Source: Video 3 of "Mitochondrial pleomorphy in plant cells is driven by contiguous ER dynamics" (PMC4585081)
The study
The authors film living cells of Arabidopsis thaliana seedlings under different light, sugar and oxygen conditions, and ask how the shape of mitochondria relates to the organisation and behaviour of the neighbouring ER.

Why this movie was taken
It follows both organelles together in a cell exposed to light after nearly 45 minutes of hypoxia; the paper's standard way of limiting oxygen is to keep the seedling submerged in water under a coverslip. Green is mito-GFP, targeted to mitochondria; red is RFP-HDEL (RER), an RFP retained in the ER lumen. The authors identify a single yellow fluorescent body as a peroxisome. No mutant is named for this movie, and observations were generally made in mid-hypocotyl cells. Single panel, confocal microscopy, about 2.8 min in total; the methods give 3.79 s between successive images. No clock is printed, and the file repeats many frames. Scale bar 5 µm.

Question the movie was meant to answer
How do the shape and position of mitochondria change over time, and how do any changes relate to the surrounding ER?

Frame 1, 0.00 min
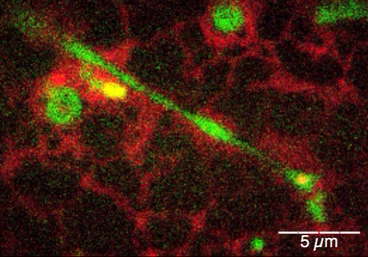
We are looking into the cortical cytoplasm of a living Arabidopsis cell, probably in the hypocotyl, where a thin layer lies between the wall and the large vacuole. RFP-HDEL fills the ER lumen and mito-GFP labels the mitochondria. Plant mitochondria are normally many separate bodies about a micrometre across; they move largely on actin with myosin, often alongside ER, and repeatedly fuse and divide, division requiring dynamin-related proteins. Low oxygen limits respiration and ATP supply, which could alter the motors, the division machinery and the ER together. The movie asks whether mitochondrial shape and position then follow the ER around them.

After nearly 45 minutes of hypoxia, the mitochondria are far from their usual uniform size. One thread runs roughly 20 µm, with swollen stretches joined by very thin ones, although a single optical plane cannot prove its matrix is continuous. Two others are rounded, one about 2 µm wide and solid, the other about 2.6 µm with a dimmer centre, suggesting a cup or a region with less matrix. ER wraps closely around both and flanks much of the thread, while elsewhere it forms an open mesh of tubules and broader patches. The peroxisome sits in ER-rich cytoplasm between the thread and the ring-shaped mitochondrion, touching a dimmer mito-GFP strand that runs back beside the thread's upper end and may be a branch of it or a separate mitochondrion. Movement cannot yet be judged.

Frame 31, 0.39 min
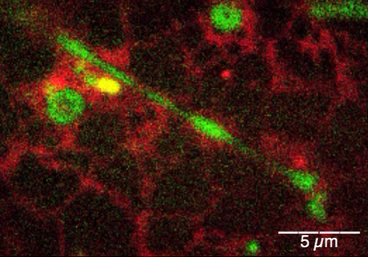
The mitochondria stay almost parked over these 23 seconds while the ER around them keeps remodelling, so the ER still moves on its own timescale after the low-oxygen period. Tubules and small sheets in the open mesh beside the upper round mitochondrion change their junctions, and the strip of ER below the peroxisome broadens into a patch. Small RFP-HDEL-rich bodies also come and go within single intervals. One overlay the lower end of the thread at the start, had shifted to its edge by 0.13 min and then left, so that overlap was transient. Their identity is unknown. A more lasting RFP-HDEL signal crosses the waist between the two lobes at that end.

Both round mitochondria keep their shape and ER surround. The peroxisome and adjacent thread segment shift together by less than half a micrometre, perhaps because shared ER or actin holds them. Just beyond the peroxisome, the thread's matrix signal dims early in this interval and then stays weak without reaching background. That could be a thin neck or a slight tilt out of focus; no separation is visible.

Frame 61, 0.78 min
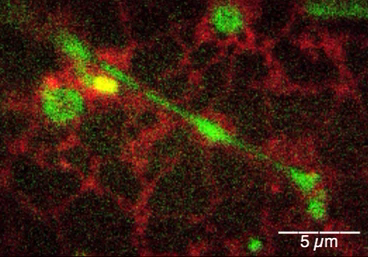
The long mitochondrion keeps its overall path but its width is uneven and changing, as if matrix and membrane were shifting along one thin tubule. Near the peroxisome, its upper end broadens while the stretch just below narrows to a faint break by 0.78 min, with the two pieces slightly offset. At that moment the broadened end looks more continuous with the dimmer strand leading to the peroxisome than with the thread, so this end may be branched or be two mitochondria lying together. A constriction or a bend out of the optical plane remains possible. The earlier weak spot beyond the peroxisome has not widened, and the fine link toward the lower end is now clearer, so neither supports completed division.

The ER remains more active. Below the upper round mitochondrion, its patches open into clearer polygons of tubules that still meet the mitochondrion's edge. A small RFP-HDEL body, probably the same one throughout, approaches the thread's lower end, overlies its neck at 0.58 min and lies beyond it at 0.65 min without visibly displacing it.

The lower round mitochondrion's dim centre becomes a slanting cleft, then partly fills, perhaps because a cupped or infolded body is tilting.

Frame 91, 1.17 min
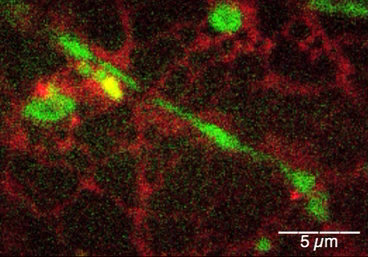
The long mitochondrion may have divided, and the shape changes now extend to its neighbours. The break comes at the weak spot just beyond the peroxisome: the matrix thread there is thin but traceable at 1.10 min; one interval later a gap of about 1 µm separates its ends, and the lower piece, swelling included, has shifted nearly half a micrometre away. That fits scission of a stretched tubule at a pre-existing neck followed by recoil or pulling, but a sudden bend out of the optical plane is not excluded. The peroxisome turns in the same interval, so local tension on shared ER or actin probably changed. The upper break seen at 0.78 min has closed again, so it was not division.

The lower round mitochondrion flattens into an oval about 3.4 by 2.2 µm, most sharply between 1.00 and 1.10 min, while it shifts about 0.7 µm away from the peroxisome. The RFP-HDEL-rich spot on its edge travels with it, and a short matrix protrusion reaches up beside that spot, suggesting tethering. The dim centre persists more faintly, consistent with a cup deforming or tilting.

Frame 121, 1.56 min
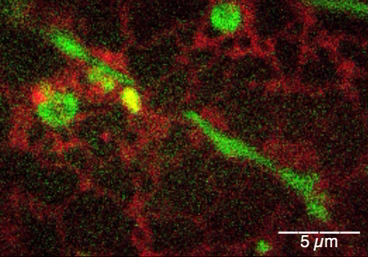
The long mitochondrion now behaves as two separate bodies, which strengthens the case for division. The gap widens from about 1 to 3.5 µm, mostly because the lower piece shortens by about 2 µm, quickly at first and then more slowly, while its far end stays almost fixed. Its thin stretches thicken as it shortens, so matrix is probably redistributing as a stretched tubule relaxes with its far end anchored; motor pulling could add to this. RFP-HDEL signal remains in the vacated path and beside the retracting tip, so the ER there was not simply dragged along.

The upper piece slides back about half a micrometre but stays a rod over 6 µm long, so release does not shorten both sides alike. After 1.43 min the peroxisome moves the opposite way by over 1 µm, past the mitochondrial tip, leaving the dimmer mito-GFP strand bunched beside the upper piece; their attachment was therefore loose or temporary.

The lower mitochondrion flattens most at 1.36 min, then rounds up around its dim centre, fitting a cup that deforms or tilts. As it returns by about 0.8 µm, the RFP-HDEL-rich spot and the matrix protrusion beside it stay on its rim, while the spot drifts about half a micrometre the other way; the contact persists but can slide.

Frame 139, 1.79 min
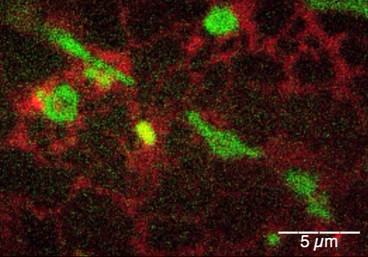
The long mitochondrion has probably divided again, at the thin neck in its lower piece, making three bodies from one thread. The neck is continuous at 1.56 min and broken by 1.63 min; the gap then widens to about 2 µm as the middle body draws in its new tip and its centre thickens. Its other tip stays nearly still, so the first retraction has ended and the new free end now relaxes. That, with the steady widening, favours scission over tilt, perhaps by dynamin-related proteins, though tension could have snapped the neck; in animal cells, pulling on thin mitochondrial tubules is itself enough to drive dynamin-dependent division (PMC10998583). A diffuse ER patch lies beside this site before and after the break, so contact alone does not explain its timing.

The peroxisome travels about 2 µm into the space left by the first break, mostly after 1.63 min, probably on actin. It was several micrometres from the second break, so it need not sit at a division site.

The lower round mitochondrion becomes a clearer ring with faint RFP-HDEL inside, consistent with ER entering a cup. ER polygons beside the upper one keep rearranging, and that mitochondrion begins to creep, about 0.4 µm by 1.79 min.

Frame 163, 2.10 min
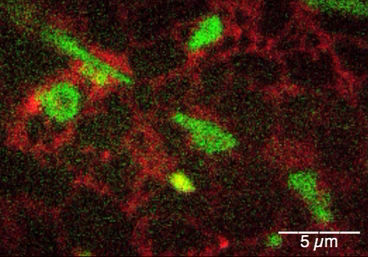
The upper round mitochondrion, which had only begun to creep, now clearly moves and deforms along the ER. Over this interval it shifts a little over 1 µm from the mesh toward a neighbouring ER strand. By 2.05 min it has drawn into a teardrop, and it then elongates with its pointed end meeting the strand. Pulling at that end through an ER contact or a shared actin track would fit, though a rounded disc turning edge-on could add to the change.

The middle body keeps relaxing after the second break: its new end retracts by about 1 µm and becomes blunt by 2.05 min, while its other tip stays put. The whole body then slips more than half a micrometre toward the upper piece, so whatever held that tip has probably let go. The gap to the lower piece reaches nearly 4 µm, with diffuse ER still beside it, which further supports scission.

The peroxisome travels nearly 4 µm, at roughly 0.2 µm/s, passing beyond the broad ER patch. It moves away from the upper piece while the middle body moves toward it, so one shared cytoplasmic flow does not explain both; myosin-driven movement is likely, and sustained travel shows that not all organelles are stalled.

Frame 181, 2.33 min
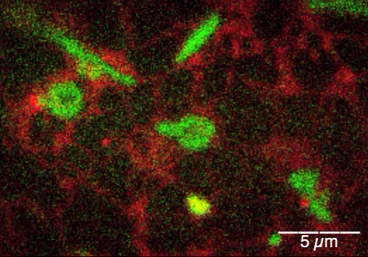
The upper mitochondrion continues to stretch, from a teardrop about 2.7 µm long into a slender rod nearly 4 µm long. Its pointed end advances about 1 µm along adjoining ER while its other end hardly moves. A rigid 2 µm disc turning edge-on could not become this long, so the mitochondrion is really being reshaped, probably pulled at the leading tip through ER contact or a shared actin track.

The middle body does the reverse, and travels as it does so. It moves about 1 µm further toward the first break, its pointed tail leading and swinging toward the diffuse ER patch, while its trailing half rounds into a bulb over 2 µm wide with a slightly dimmer centre. The gap to the lower piece therefore passes 5 µm. Relaxation after division may produce round forms like those present at the start, though this travel shows that something also pulls or carries the body. RFP-HDEL also borders the bulb.

In the lower piece, an RFP-HDEL body overlies the waist at 2.26 min and lies beside it at 2.33 min, with no visible break. The peroxisome travels almost 2 µm, then stops after 2.26 min, consistent with intermittent motor-driven movement.

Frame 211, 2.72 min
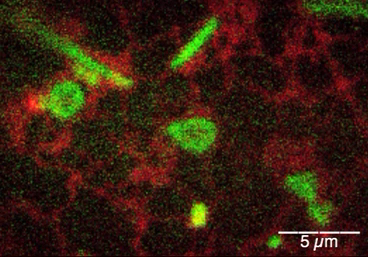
The middle body absorbs its tail: the tip retracts nearly half a micrometre, mostly by 2.53 min, while the bulb's far side stays put, leaving a compact teardrop about 3.5 µm long. Membrane tension and matrix redistribution after scission could drive this. The adjacent ER patch opens and reforms farther away, so it shows no sign of anchoring that tail. The bulb's centre is now clearly dimmer than its rim.

The upper mitochondrion is a thin rod just over 4 µm long and has stopped stretching. It slips about a quarter of a micrometre along the flanking ER by 2.41 min, then stays parked at the same length, so whatever pulled it has probably ended or is now balanced; it does not spring back to a disc. The lower piece keeps its two lobes around a waist that is still linked. An RFP-HDEL body crosses the waist, then leaves without a visible break, so passing contact did not sever it.

The ring-shaped mitochondrion stays beside its ER spot. Overall, mitochondria reshape within minutes in close company with ER, but this movie cannot separate ER pulling from shared actin, or light from recovery.

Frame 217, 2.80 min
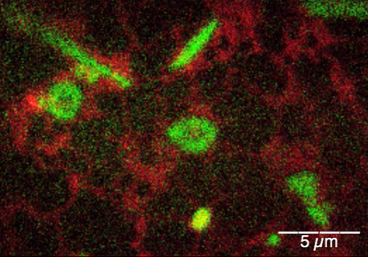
The middle body nearly completes its change from a fragment of the thread into a rounded mitochondrion. Over these last five seconds its blunt point draws in by about a quarter of a micrometre, leaving an oval about 3.4 by 2.3 µm that holds its position. Matrix signal stays weaker at its centre, about 0.7 of the rim, with faint RFP-HDEL signal there, much as in the ring-shaped mitochondrion. This strengthens the idea that division products can become the ring-like round forms seen at the start. Tension alone should give a solid ball, so a dim centre suggests flattening or cupping, perhaps around ER, though one noisy optical plane cannot prove it. The upper piece of the same thread, by contrast, is still a rod over 6 µm long, so rounding does not follow every division.

The nearby ER patch spreads into a branched strand with small openings and joins the ER below, so the ER remodels faster than the mitochondrion it borders. The upper rod stays almost still along its ER. The lower piece's second lobe lengthens but its waist still holds, so no third division is shown. The peroxisome only turns and shifts about 0.2 µm.

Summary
Mito-GFP mitochondria and RFP-HDEL-labelled ER share a thin cortical cytoplasm. At 0.00 min, after nearly 45 minutes of hypoxia, a mitochondrial thread about 20 µm long and round mitochondria 2 to 2.6 µm wide lie close to an ER that keeps remodelling. The mitochondria stay nearly parked for the first 0.8 min. The thread then probably divides twice, between 1.10 and 1.17 min at a weak spot near the peroxisome and between 1.56 and 1.63 min at a lower neck. The free ends of the middle body retract, as expected if a stretched tubule were released; the first gap reaches 3.5 µm, and the second passes 5 µm as the body also travels. The middle fragment forms a bulb by 2.33 min and is an oval with a dim centre at 2.80 min, whereas the upper piece remains a rod over 6 µm long. Meanwhile the upper round mitochondrion creeps from about 1.7 min, then stretches into a rod just over 4 µm long beside ER and parks from 2.41 min. The lower ring stays round apart from transient flattening. The peroxisome starts moving after 1.43 min, travels several micrometres, probably on actin, and stops after 2.26 min, so movement in this cytoplasm is not generally stalled.

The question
The movie answers partly. Shape and position clearly change within minutes: thread to fragments (0.78, 1.79 min), fragment to rounded body (2.33, 2.80 min), and round body to rod (1.79, 2.33 min). The relation to ER is close but less clear. ER borders the round mitochondria, flanks the rod, meets its leading tip as it stretches and may enter the rings, supporting a shared neighbourhood in which ER could guide or constrain shape. However, ER remodels while neighbouring mitochondria stay still, diffuse ER lies beside the second break before and after it, and RFP-HDEL crosses the waist of the lower piece for over a minute without a break there. One plane without an actin marker cannot separate ER pulling from shared tracks, and without a dark or aerated comparison, the effect of light cannot be judged.

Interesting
A division product rounds up and gains a dim centre within about 1.2 minutes of the second break, while the upper piece does not, and in the paper's second movie, from another seedling, fission products stay thin rods. Cups or discs may therefore form from some relaxing tubules, perhaps around ER, and release alone may not suffice. The rounding is firm; the cup is uncertain. Fast z-stacks with a mitochondrial outer-membrane marker, or electron tomography, would test it.

An RFP-HDEL-rich spot, with a short matrix protrusion beside it, stays on the lower ring's rim while that mitochondrion shifts and deforms, and passes about a quarter of the way round it. It may mark a lasting contact site that slides or turns with the mitochondrion; persistence is fairly sure, tethering is a guess. Split-fluorescent contact reporters, or optical tweezers pulling either organelle, could test it.

The peroxisome runs at about 0.2 µm/s while most mitochondria hardly move, so anchoring or motor recruitment may differ between organelles. Even so it is slow: in another plant study epidermal peroxisomes averaged 0.77 µm/s (PMC13012880), so motility may be only partly restored. The contrast is clear, but only one peroxisome was seen. Tracking many organelles with an actin marker, through reoxygenation and with latrunculin or myosin mutants, would show whether it is general.

